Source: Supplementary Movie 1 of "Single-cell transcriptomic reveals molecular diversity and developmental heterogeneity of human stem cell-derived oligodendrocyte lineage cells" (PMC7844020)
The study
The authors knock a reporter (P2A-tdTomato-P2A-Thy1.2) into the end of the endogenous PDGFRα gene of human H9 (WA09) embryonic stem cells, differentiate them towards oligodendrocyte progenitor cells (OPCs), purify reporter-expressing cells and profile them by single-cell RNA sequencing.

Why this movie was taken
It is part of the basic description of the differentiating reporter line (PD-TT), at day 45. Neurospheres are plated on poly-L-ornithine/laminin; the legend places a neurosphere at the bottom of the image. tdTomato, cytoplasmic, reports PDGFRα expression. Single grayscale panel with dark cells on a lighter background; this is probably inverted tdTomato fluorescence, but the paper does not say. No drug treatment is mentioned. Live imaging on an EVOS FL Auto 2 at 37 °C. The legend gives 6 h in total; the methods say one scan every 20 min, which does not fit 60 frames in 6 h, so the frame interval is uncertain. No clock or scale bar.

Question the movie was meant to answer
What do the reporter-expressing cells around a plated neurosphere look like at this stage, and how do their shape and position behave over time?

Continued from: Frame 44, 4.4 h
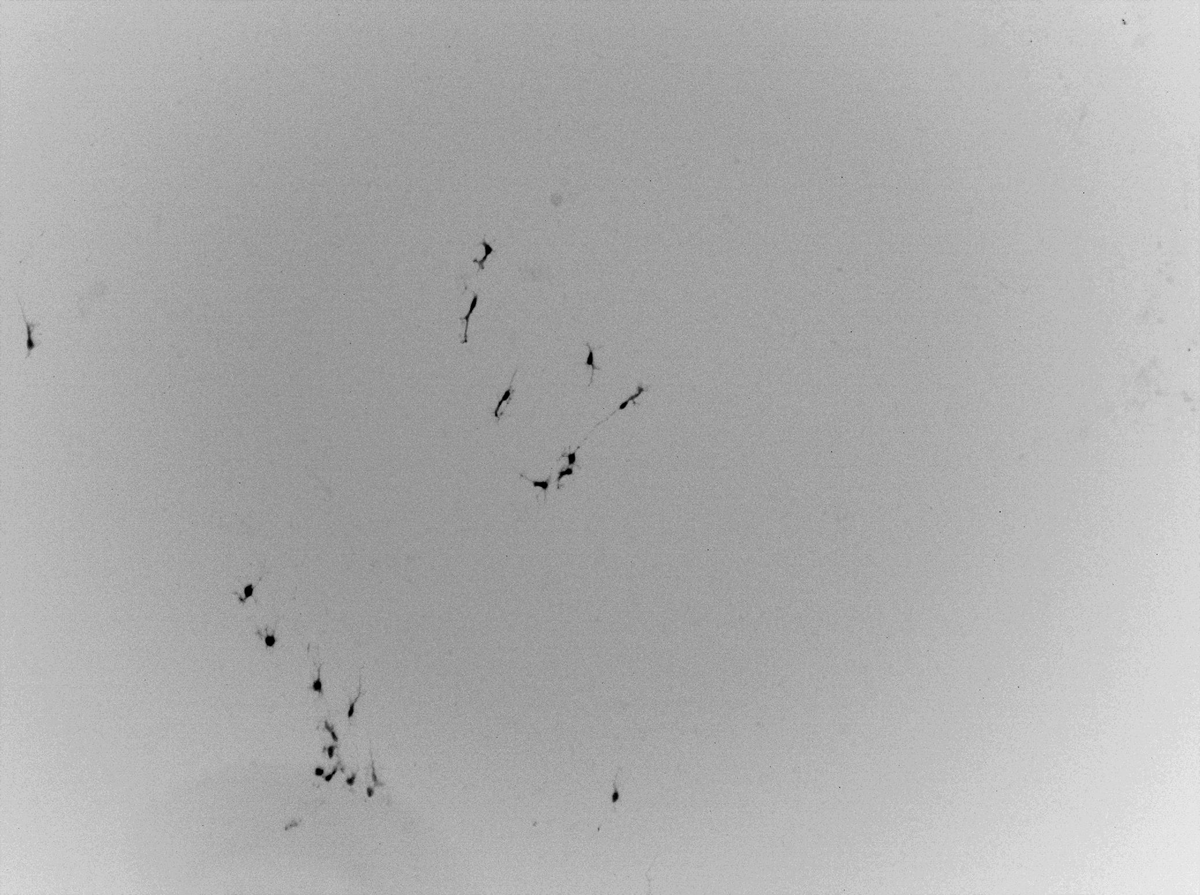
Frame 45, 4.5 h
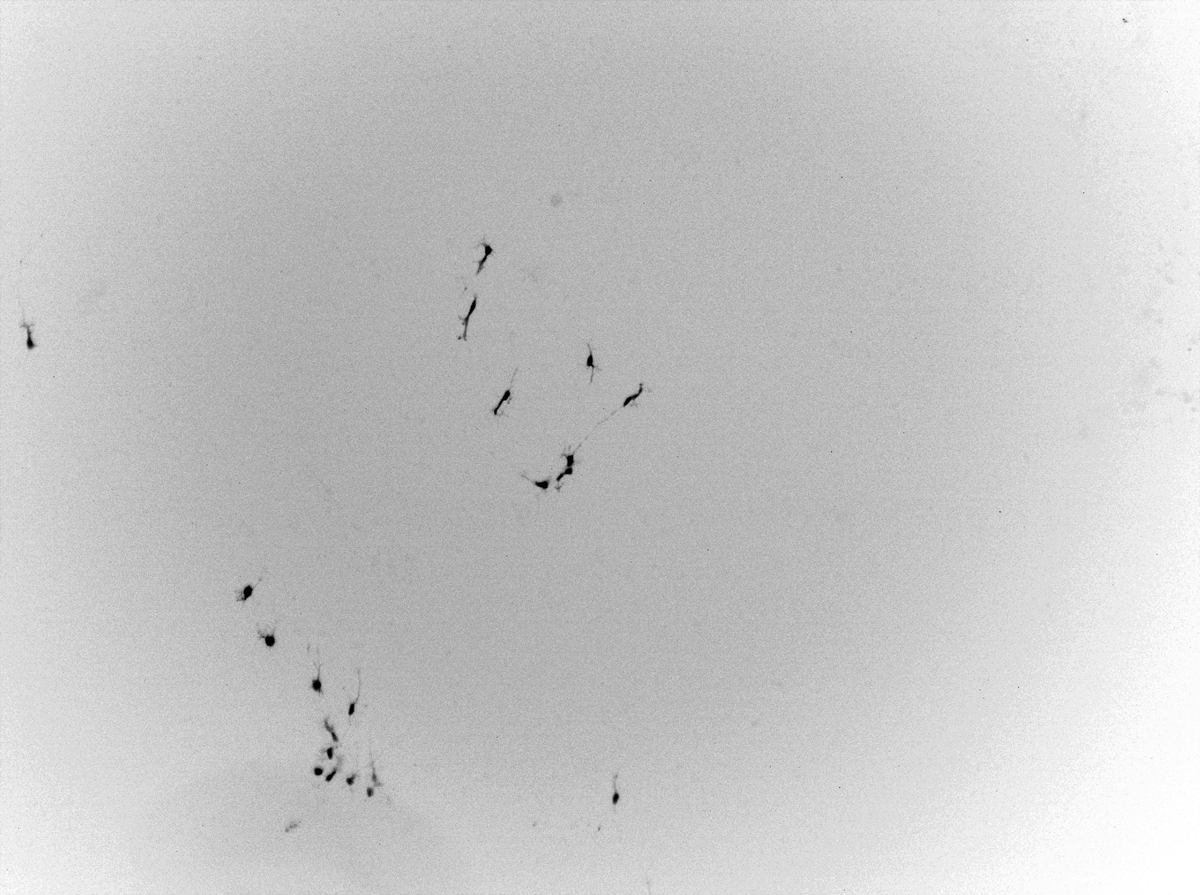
The slim cell keeps carrying its soma into its own leading process: the branched tip barely moves, while the soma lengthens toward it and closes much of the remaining gap, leaving the strand behind intact. This extends the uncoupled phase seen just before, and fits a front that is anchored again, or at least stalled, while actomyosin draws the cell body up to it.

The outlying cell that had curled its sphere-facing process straightens and re-extends it with little soma movement, so the curl was a brief excursion of the process rather than a turn. The close pair merges visually again, so the two cells remain in contact or overlap.

The isolated cell far from the group keeps the long, thin outward process it has carried since the start, and only its short prongs change, so it probes without moving. The file and rim somata essentially hold position, with no new sign of division.

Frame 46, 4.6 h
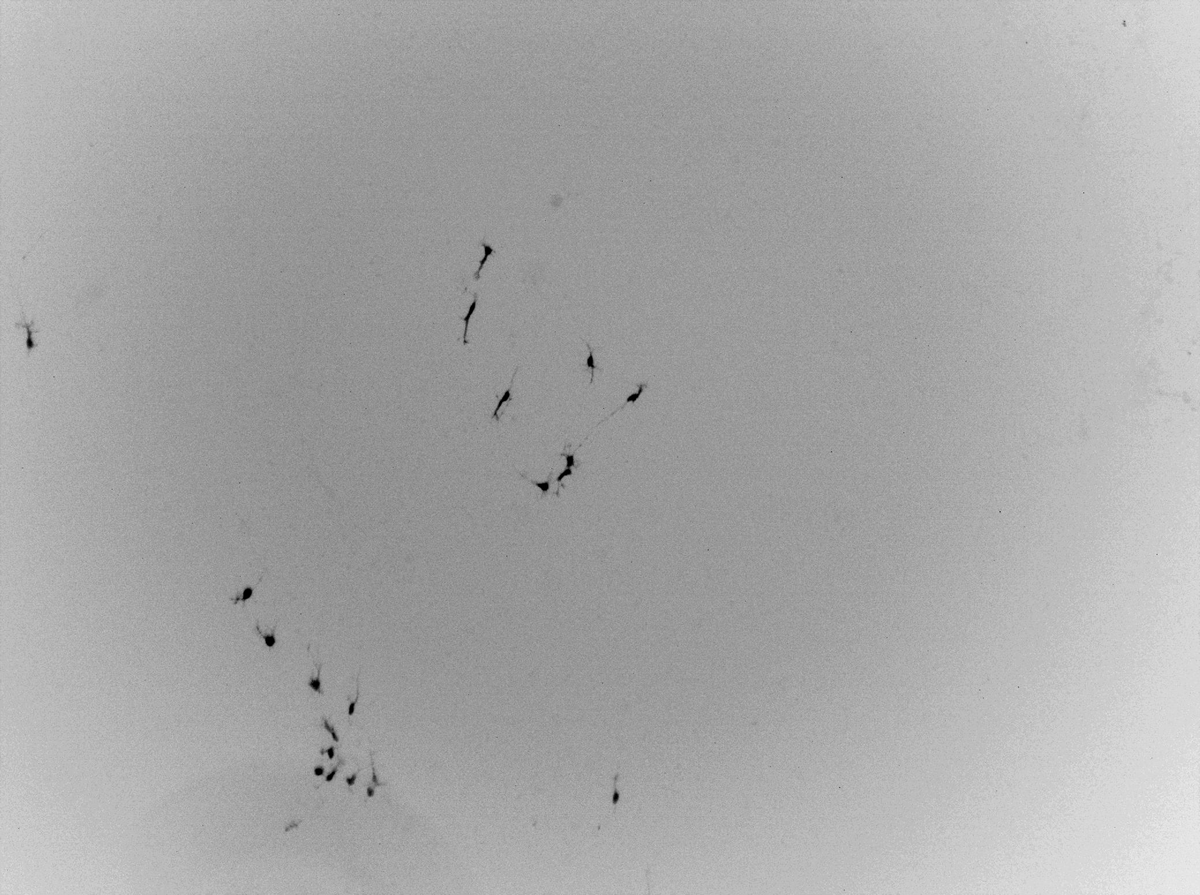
The slim cell seems to be completing its soma translocation. Its cell body, stretched forward a frame ago, is now shorter and thicker just behind an almost stationary branched tip, and the trailing strand still reaches back toward the close pair. This fits an elongated soma recoiling into its front once actomyosin has pulled it up, though one frame step cannot show whether a new leading process will follow.

Elsewhere, processes change more than positions. The two outlying cells farthest from the sphere keep their somata in place while their sphere-facing processes look slightly longer and straighter. The second cell of the file holds a clearer process toward its outermost neighbour, which has regrown a side prong, consistent with continued local probing.

The isolated cell still carries its thin outward process and short prongs; the process looks fainter only because the background shifted. The rim cells hold position, and no labelled cell appears in the empty ground beyond the group.

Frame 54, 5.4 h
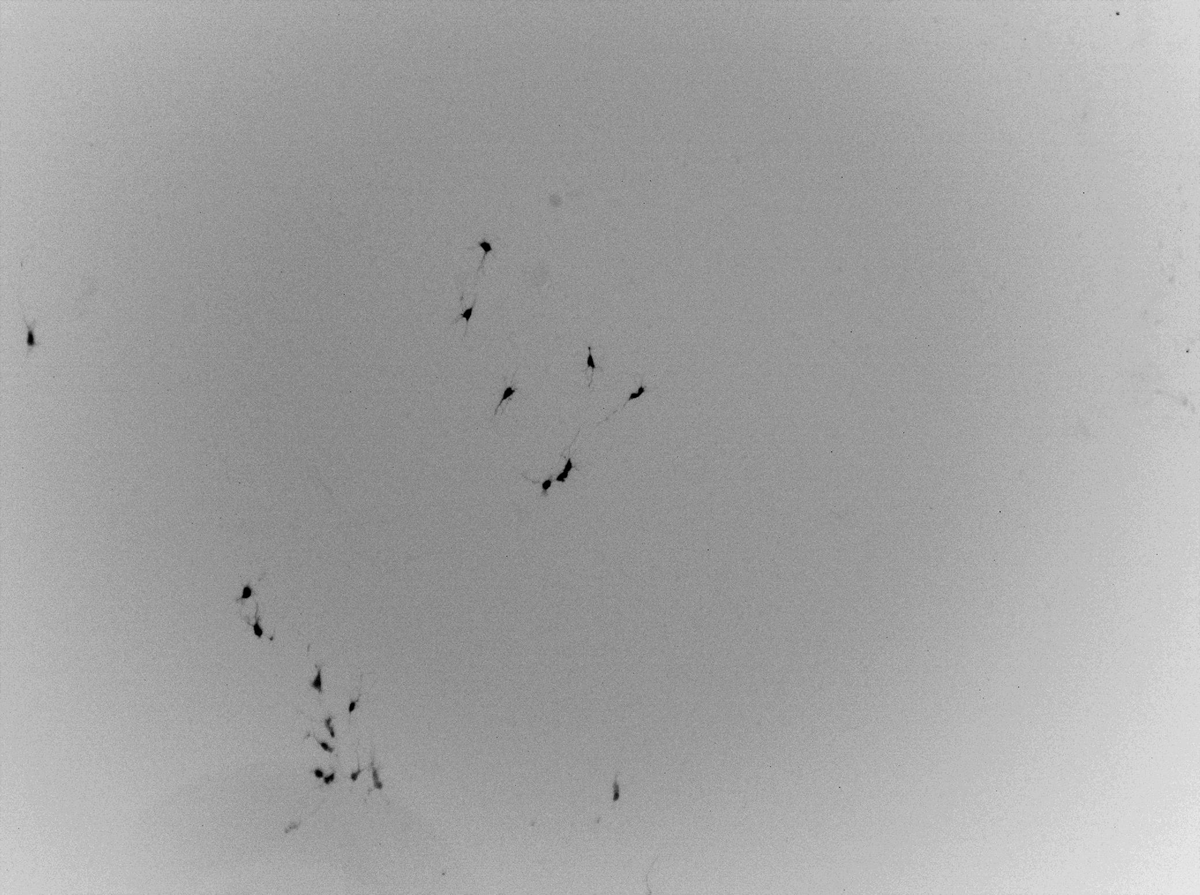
The second cell of the file now makes the two-step movement. It first lengthens a thin process until it reaches its outermost neighbour while its soma stays put. The soma then advances toward that neighbour over about three frames and slows, drawing out a thin trailing process with a tdTomato-filled bulb at its end. This fits anchorage, perhaps on the neighbour itself, followed by actomyosin-driven soma translocation, with the rear attachment not yet released. The outermost cell barely moves, so the gap between them narrows.

The two outlying cells farthest from the sphere lose their sphere-facing extensions, with different outcomes. One first carries its soma a little further into its long spindle and then condenses there, so it keeps the inward ground gained since about 2 h. The other keeps its soma still as its thick process thins to a filament, so its extension led to no travel.

The slim cell stays parked with its soma at its front and its strand still trailing, so no new leading process has followed its translocation. The close pair merges again, with the neighbouring cell now compact beside it. The rim cells rearrange slightly, without clear escape or division.

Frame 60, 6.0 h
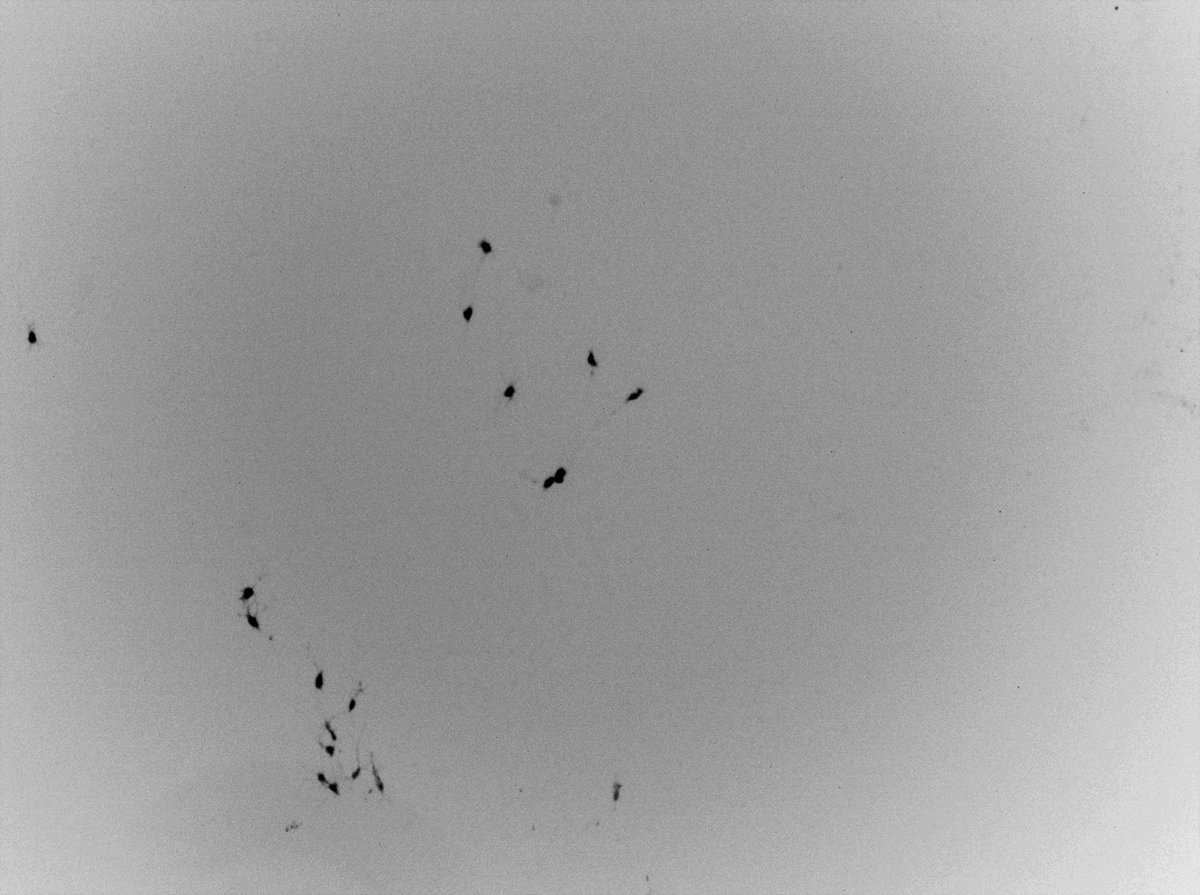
The outlying cells are withdrawing their processes and compacting, rather than starting new steps. The cell beside the group loses its thick sphere-facing process early in the interval, then stays nearly round and in place; the two farthest from the sphere and the isolated cell also become smoother, with only short filaments. This fits lost adhesion or a pause between steps, though near-synchronous retraction could also reflect stress from imaging or culture conditions. The outlying cells also lose some focus as the interval opens, while the rim gains it; this may hide fine filaments, but not the loss of thick processes.

The close pair draws in its prongs, thickens into one heavy body and settles against the compact cell beside it. The two outlines can no longer be told apart, which fits tighter contact between cells counted separately before. The slim cell's strand fades near that body, possibly as its rear attachment releases, yet its soma does not advance.

File and rim cells keep more processes. The second file cell creeps closer to its outermost neighbour, while one rim soma shifts sphereward, leaving movement local and without collective dispersal.

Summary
These human progenitors, marked by tdTomato from the PDGFRα locus, explore the laminin by extending and withdrawing processes, and occasionally pull the soma after them, probably by actomyosin. At 0.0 h most are bipolar, in a file at the sphere's edge or scattered beyond it. A large spindle-shaped cell rounds at about 0.8 h and divides at about 1.4 h into two touching spheres, which re-spread by 1.7 h. A slim cell, most simply the outer daughter, leaves that site by 2.5 h, travels outward to 4.1 h, then brings its soma up to its stalled front by 4.6 h. Another soma moves in a burst toward the division site between 3.0 and 3.3 h, one rim cell moves outward by 4.1 h, one far cell works its way inward from about 2 to 4.9 h, and the second file cell advances from 5.1 h. From about 5 to 6.0 h most outlying cells lose their thick processes and compact, while file and rim cells keep more of theirs. Directions stay mixed, without collective dispersal. Clock times depend on the uncertain frame interval.

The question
The movie answers this partly. Shape is clear: reporter-expressing cells have small somata with one or two main processes and few branches, without mature arbors (0.0, 1.7 h). Behaviour is also clear in kind: processes remodel continually while somata move intermittently. Some cells end where they began, while others shift by two to five widths of the rounded mitotic cell, outward (slim cell, bipolar rim cell) or inward (outermost file cell, one far cell) (0.0 against 6.0 h). The slim cell is the best example of outward travel (4.1, 4.5 h). Reporter-expressing cells can also divide (1.4 h). The late compaction (6.0 h) shows that the bipolar form is not permanent. Still unanswered are speed, because scale and frame interval are uncertain; cell identity; and whether the outlying cells originally came from this sphere.

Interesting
First, the outlying cells compact within about the same late period, whereas cells near the sphere keep more processes. Sphere-derived factors or unlabelled supporting cells may sustain adhesion, or exposed cells may be more sensitive to light or culture stress. The loss of thick processes is real, but a late focus change that favours the sphere's side exaggerates the contrast. In the day-65 movie of the same line, cells also become more compact during recording, both near and far from the sphere, which favours a recording effect. Vary light dose, add sphere-conditioned medium and follow recovery.

Second, one cell rounds, splits into two spheres and gives a daughter that apparently migrates off within about an hour on the labelled clock. Division of a reporter-expressing cell is seen with high confidence; which later soma is which daughter is moderate, because of overlap with a neighbour. A nuclear H2B label would follow the daughters, and staining them would show whether both stay OPCs.

Third, some cells approach and stay close: the second file cell beside its neighbour, and the cell that travels to the close pair and ends against it (6.0 h). In tissue, migrating OPCs withdraw processes and turn away after touching one another (PMC8766310), so repulsion may be weak or immature here. Confidence is low with so few cells. Test by tracking many encounters with a membrane label.

